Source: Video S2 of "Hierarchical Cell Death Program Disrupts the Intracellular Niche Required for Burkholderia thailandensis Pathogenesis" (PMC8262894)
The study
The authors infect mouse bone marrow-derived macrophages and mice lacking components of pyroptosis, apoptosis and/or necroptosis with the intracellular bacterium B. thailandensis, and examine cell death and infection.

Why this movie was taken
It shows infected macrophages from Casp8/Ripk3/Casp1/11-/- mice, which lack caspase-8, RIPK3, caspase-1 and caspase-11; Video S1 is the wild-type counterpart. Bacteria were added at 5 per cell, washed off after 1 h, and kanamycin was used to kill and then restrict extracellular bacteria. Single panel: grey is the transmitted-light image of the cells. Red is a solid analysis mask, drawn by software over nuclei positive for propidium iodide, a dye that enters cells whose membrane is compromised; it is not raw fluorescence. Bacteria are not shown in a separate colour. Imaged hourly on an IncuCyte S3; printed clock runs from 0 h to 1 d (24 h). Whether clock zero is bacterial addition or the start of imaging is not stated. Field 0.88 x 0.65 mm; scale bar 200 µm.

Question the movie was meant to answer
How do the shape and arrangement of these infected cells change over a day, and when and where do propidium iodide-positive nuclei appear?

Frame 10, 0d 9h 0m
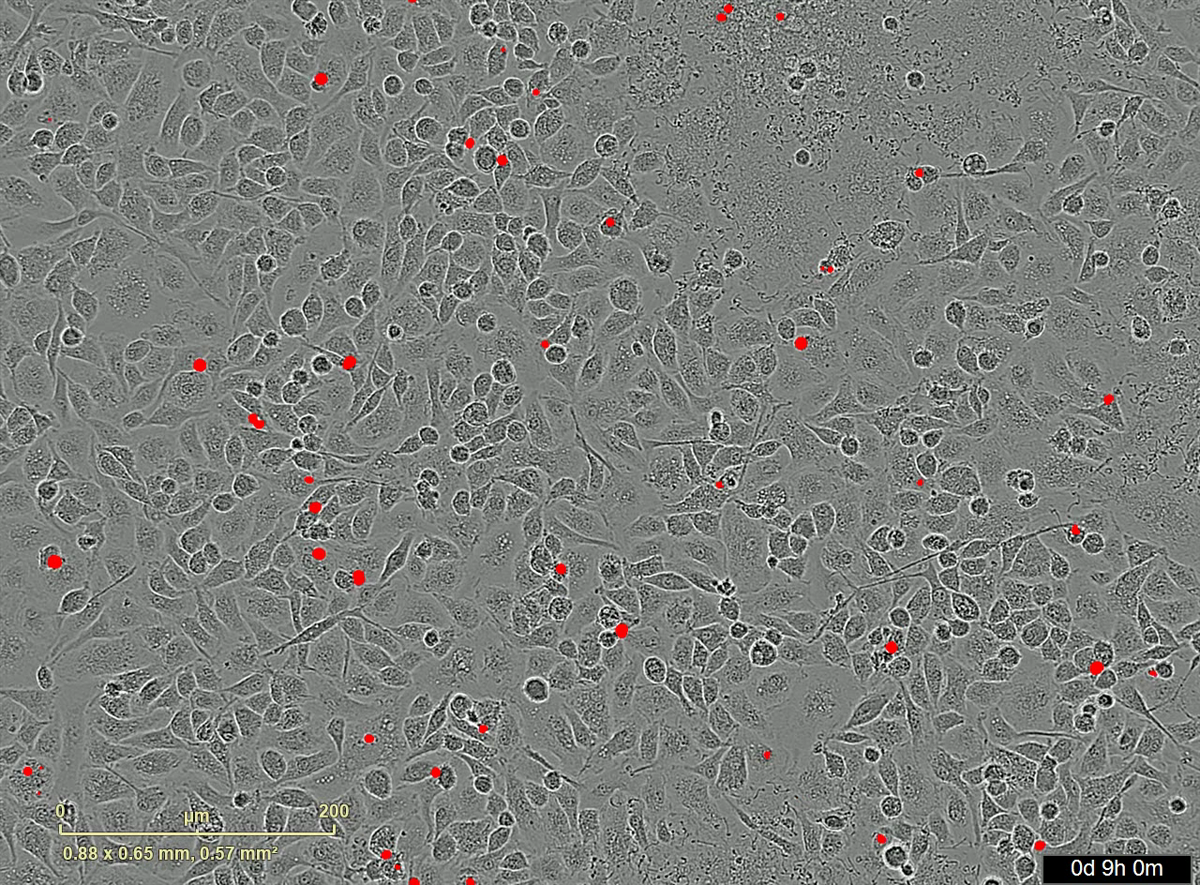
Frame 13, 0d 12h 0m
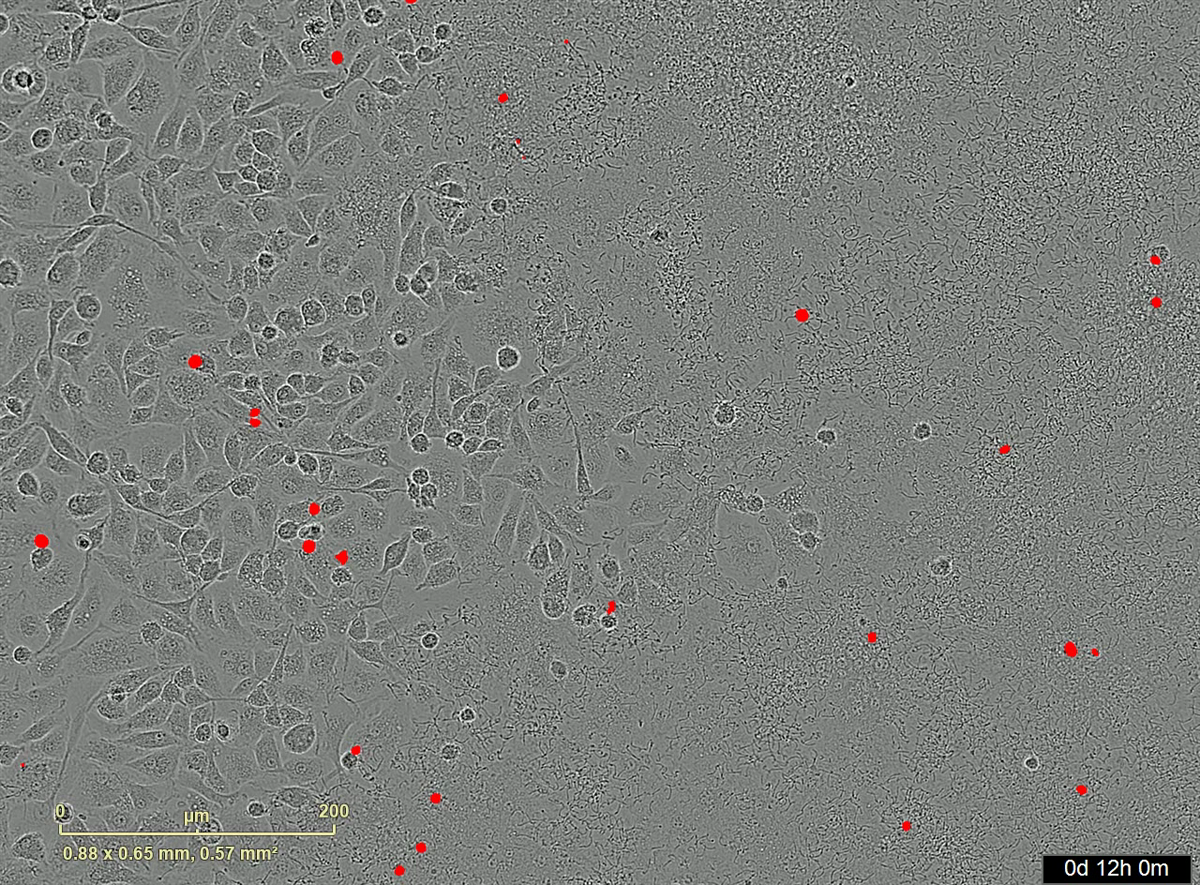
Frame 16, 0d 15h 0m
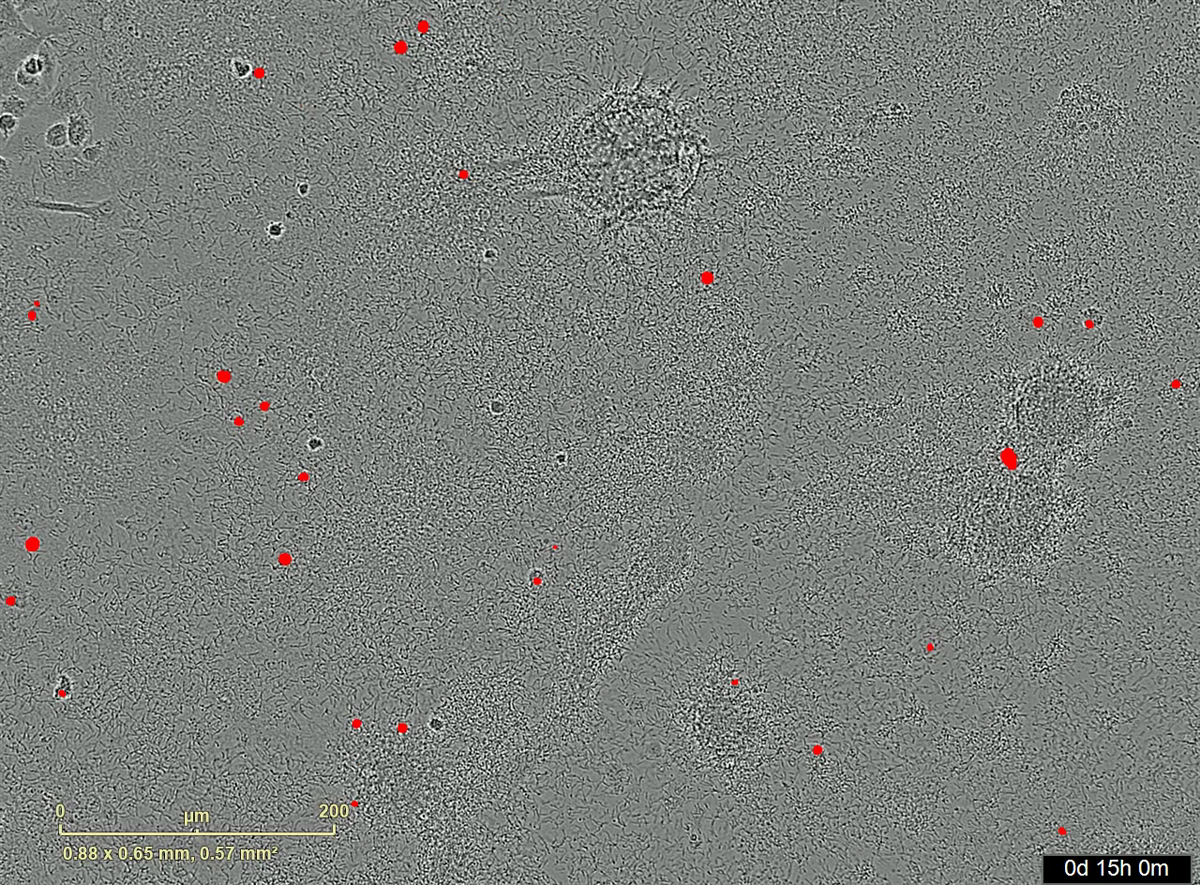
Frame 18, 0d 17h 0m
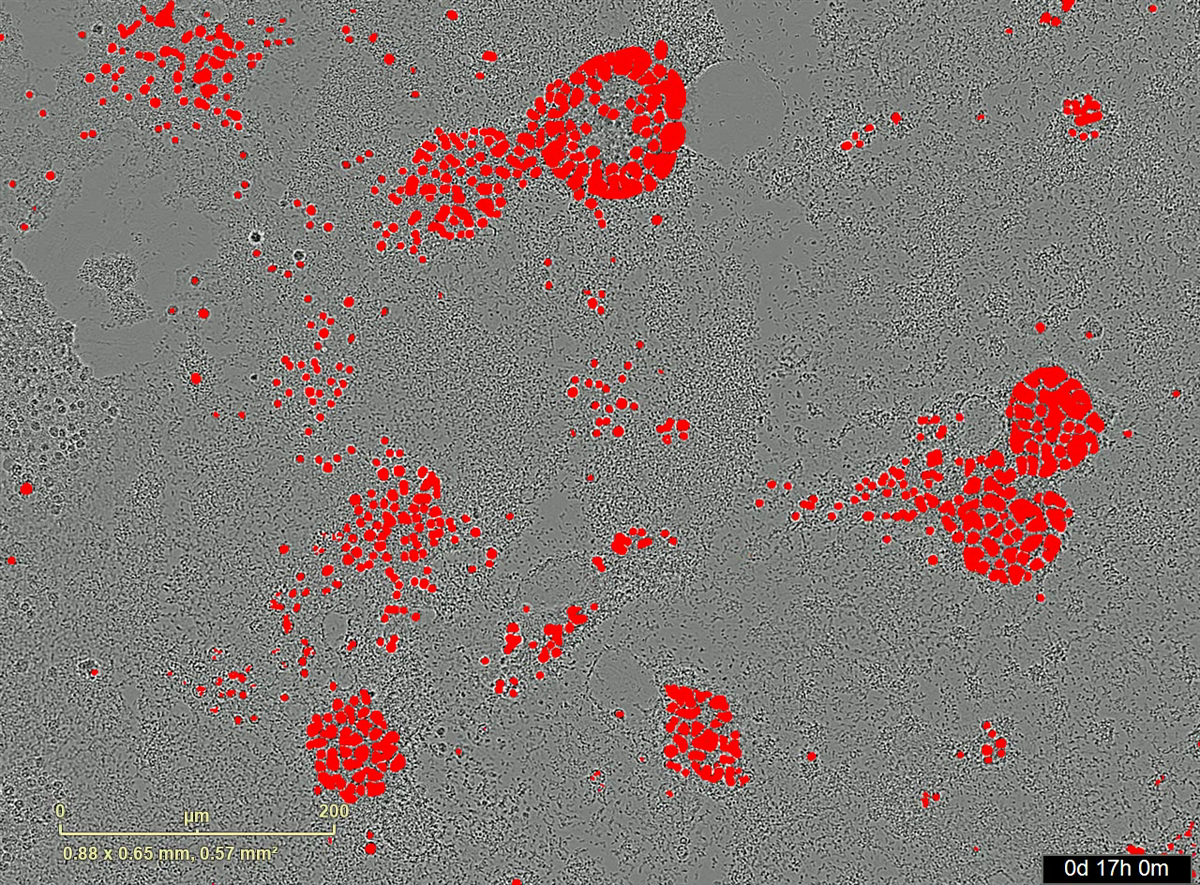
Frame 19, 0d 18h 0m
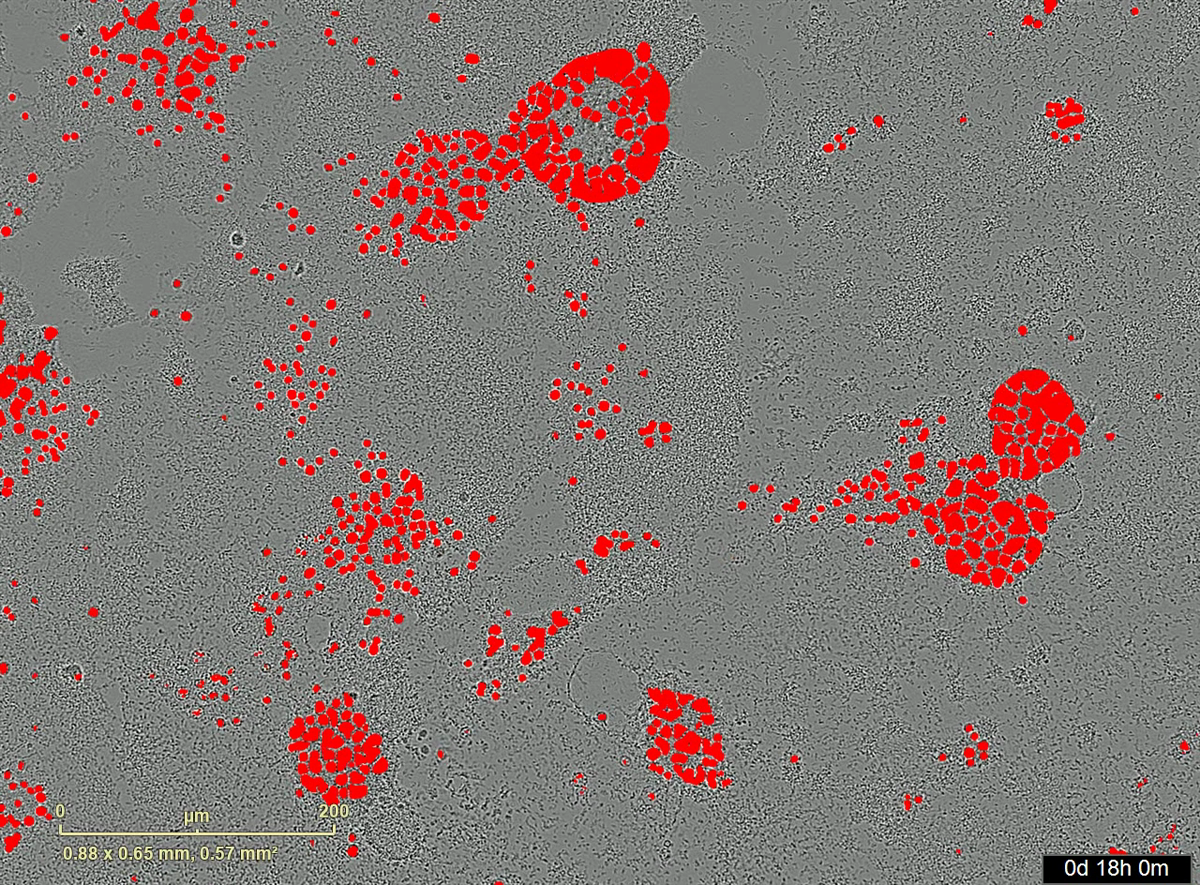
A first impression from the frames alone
Syncytium age does not set rupture time: old and young giant cells fail within about two hours of each other. Seen: the top focus is distinct from 4 h and dye-positive only at 17 h, about 13 h later. Cells at the left still have separate outlines at 13 h, yet their nuclei are dye-positive at 17 h, about 2-4 h after losing those outlines. The right-hand masses, whose areas converted later than the top focus, become positive first, at 16 h. Inference: a fixed death timer started by each fusion event does not fit. A condition shared across the field (energy or nutrient exhaustion, acidification, oxygen use, total bacterial load), or rupture transmitted through connected cytoplasm, fits better. Notes 6-7 gave the two-hour spread but did not compare rupture with local age.

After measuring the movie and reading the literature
Old and newly fused cells rupture together
In one field of infected macrophages, areas that had fused early and areas that had fused only hours before took up a death dye in the same hour, behind a sharp boundary that crossed the field from right to left over about two hours.

Macrophages infected with B. thailandensis fuse with their neighbours. In cells lacking caspase-8, RIPK3, caspase-1 and caspase-11 this continues until nearly the whole field has lost its cell outlines. Do long-fused regions become leaky to propidium iodide before newly fused ones?

In this one field they do not. An outline-free patch is visible at top centre by 4-7 h, while cells at the left still have outlines at 13 h. Yet the dense top mass goes from 1 of 33 to 32 of 33 positive between 16 and 17 h, and the young left region from 0 of 143 to 136 of 147 in the same hour. A fixed timer started by each local fusion does not fit. Final position is only a proxy for fusion history, because nuclei move before death.

The pixels add a spatial rule that the first reader did not describe. At 16 h a sharp edge crosses the field: right of it 96 of 124 objects are positive, in the middle 5 of 365, at far left 0 of 27. At 17 h a second edge bounds a far-left group whose nuclei are visible but unstained, and they turn at 18 h. This suggests that old and young regions ruptured together because they had become one giant cell.

That step is inference, and two tests went against it. A plain vertical line sorts the nuclei at 16 h as well as the traced edge does (accuracy 0.942 and 0.936), and 22 of 49 objects that turned late fall outside the far-left zone I had drawn. A front crossing one continuous sheet from right to left, about 600 px an hour, fits those facts too. Against such a front, the objects still unstained on the right at 16 h are mostly those farthest from the edge (27 of 44 positive, against 69 of 80 nearer). Both accounts agree with the first reader's option of transmission through connected cytoplasm. A common clock may still set the window, since the paper's well averages rise mainly between 15 and 19 h, but it would not by itself draw an edge.

The paper already reports 'focal, synchronized cell death' for these movies, and its blots show caspase-9, -3 and -7 cleavage at 24 h but not visibly at 12 h, so the trigger at 16 h is unresolved. What is left as new is the age comparison and the edge, in a single field. Imaging every few minutes with a cytoplasmic marker would separate whole-cell failure from a front; changing the medium at 13 h would test the shared clock.

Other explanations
1. One continuous sheet with a rupture front moving right to left, about 35%. For: the leading limit sits near x = 700 px at 16 h, 100 px at 17 h and beyond the border at 18 h, compatible with one steady front; a vertical line fits as well as the edge; a dead object near the edge moved about 160 px left between 12 and 16 h while a left landmark stayed within about 35 px, fitting contraction or tearing. Against: late objects on the far right, and a dye-free side so close to the edge. This is also transmission through connected cytoplasm, one of the first reader's options.
2. A common well condition or infection clock setting the 16-18 h window: likely to contribute, about 55%, not exclusive with the others. For: Fig. 1C is flat to about 14 h and does most of its rise at 15-19 h with small errors across at least four wells. Against as sole cause: the sharp edge.
3. A fixed timer started by each local fusion, about 5%: contradicted by the lags. A timer started by the first fusion in each giant cell is not excluded.
4. Local bacterial load threshold, about 15%: no bacterial channel, untested.
5. Mask or focus artefact, about 5%: grey texture changes with dye entry and the curve matches Fig. 1C; but incomplete masking on the right at 16 h could be thresholding.

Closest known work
Nearest is the source paper, PMC8262894 (opened at passages and figures): reports focal, synchronized death of the giant cells in this movie. Left as new: the comparison with fusion age, and the sharp edge between regions an hour apart. PMC7082077 (opened at passages): B. thailandensis in IFN-signalling-deficient macrophages, fusion 6-12 h, then lysis and Sytox uptake 12-16 h; same order of events, other genotype, no region-by-region age seen in passages read. PMC8406320 (opened at passages): HeLa cells, fusion from 6-8 h, pyroptosis limits it; old versus young fused regions not seen in passages read. PMC4077104 and PMC10940750: titles and openings only; giant cell imaging assay and death of virus-envelope syncytia. Other searches gave nothing closer.

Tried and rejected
Phase correlation of grey images gave zeros in several late frames and was replaced by red-object matching. Fusion time could not be mapped nucleus by nucleus because alignment before 16 h rests on 4-5 matches. The edge was sought before 15 h: weak. Shifting it ±60 px keeps the split, but so does replacing it by a vertical line, so robustness to shift is not evidence for that edge. My first draft rated discrete units at about 70%; the straight-line test and the 22 late objects lowered it.

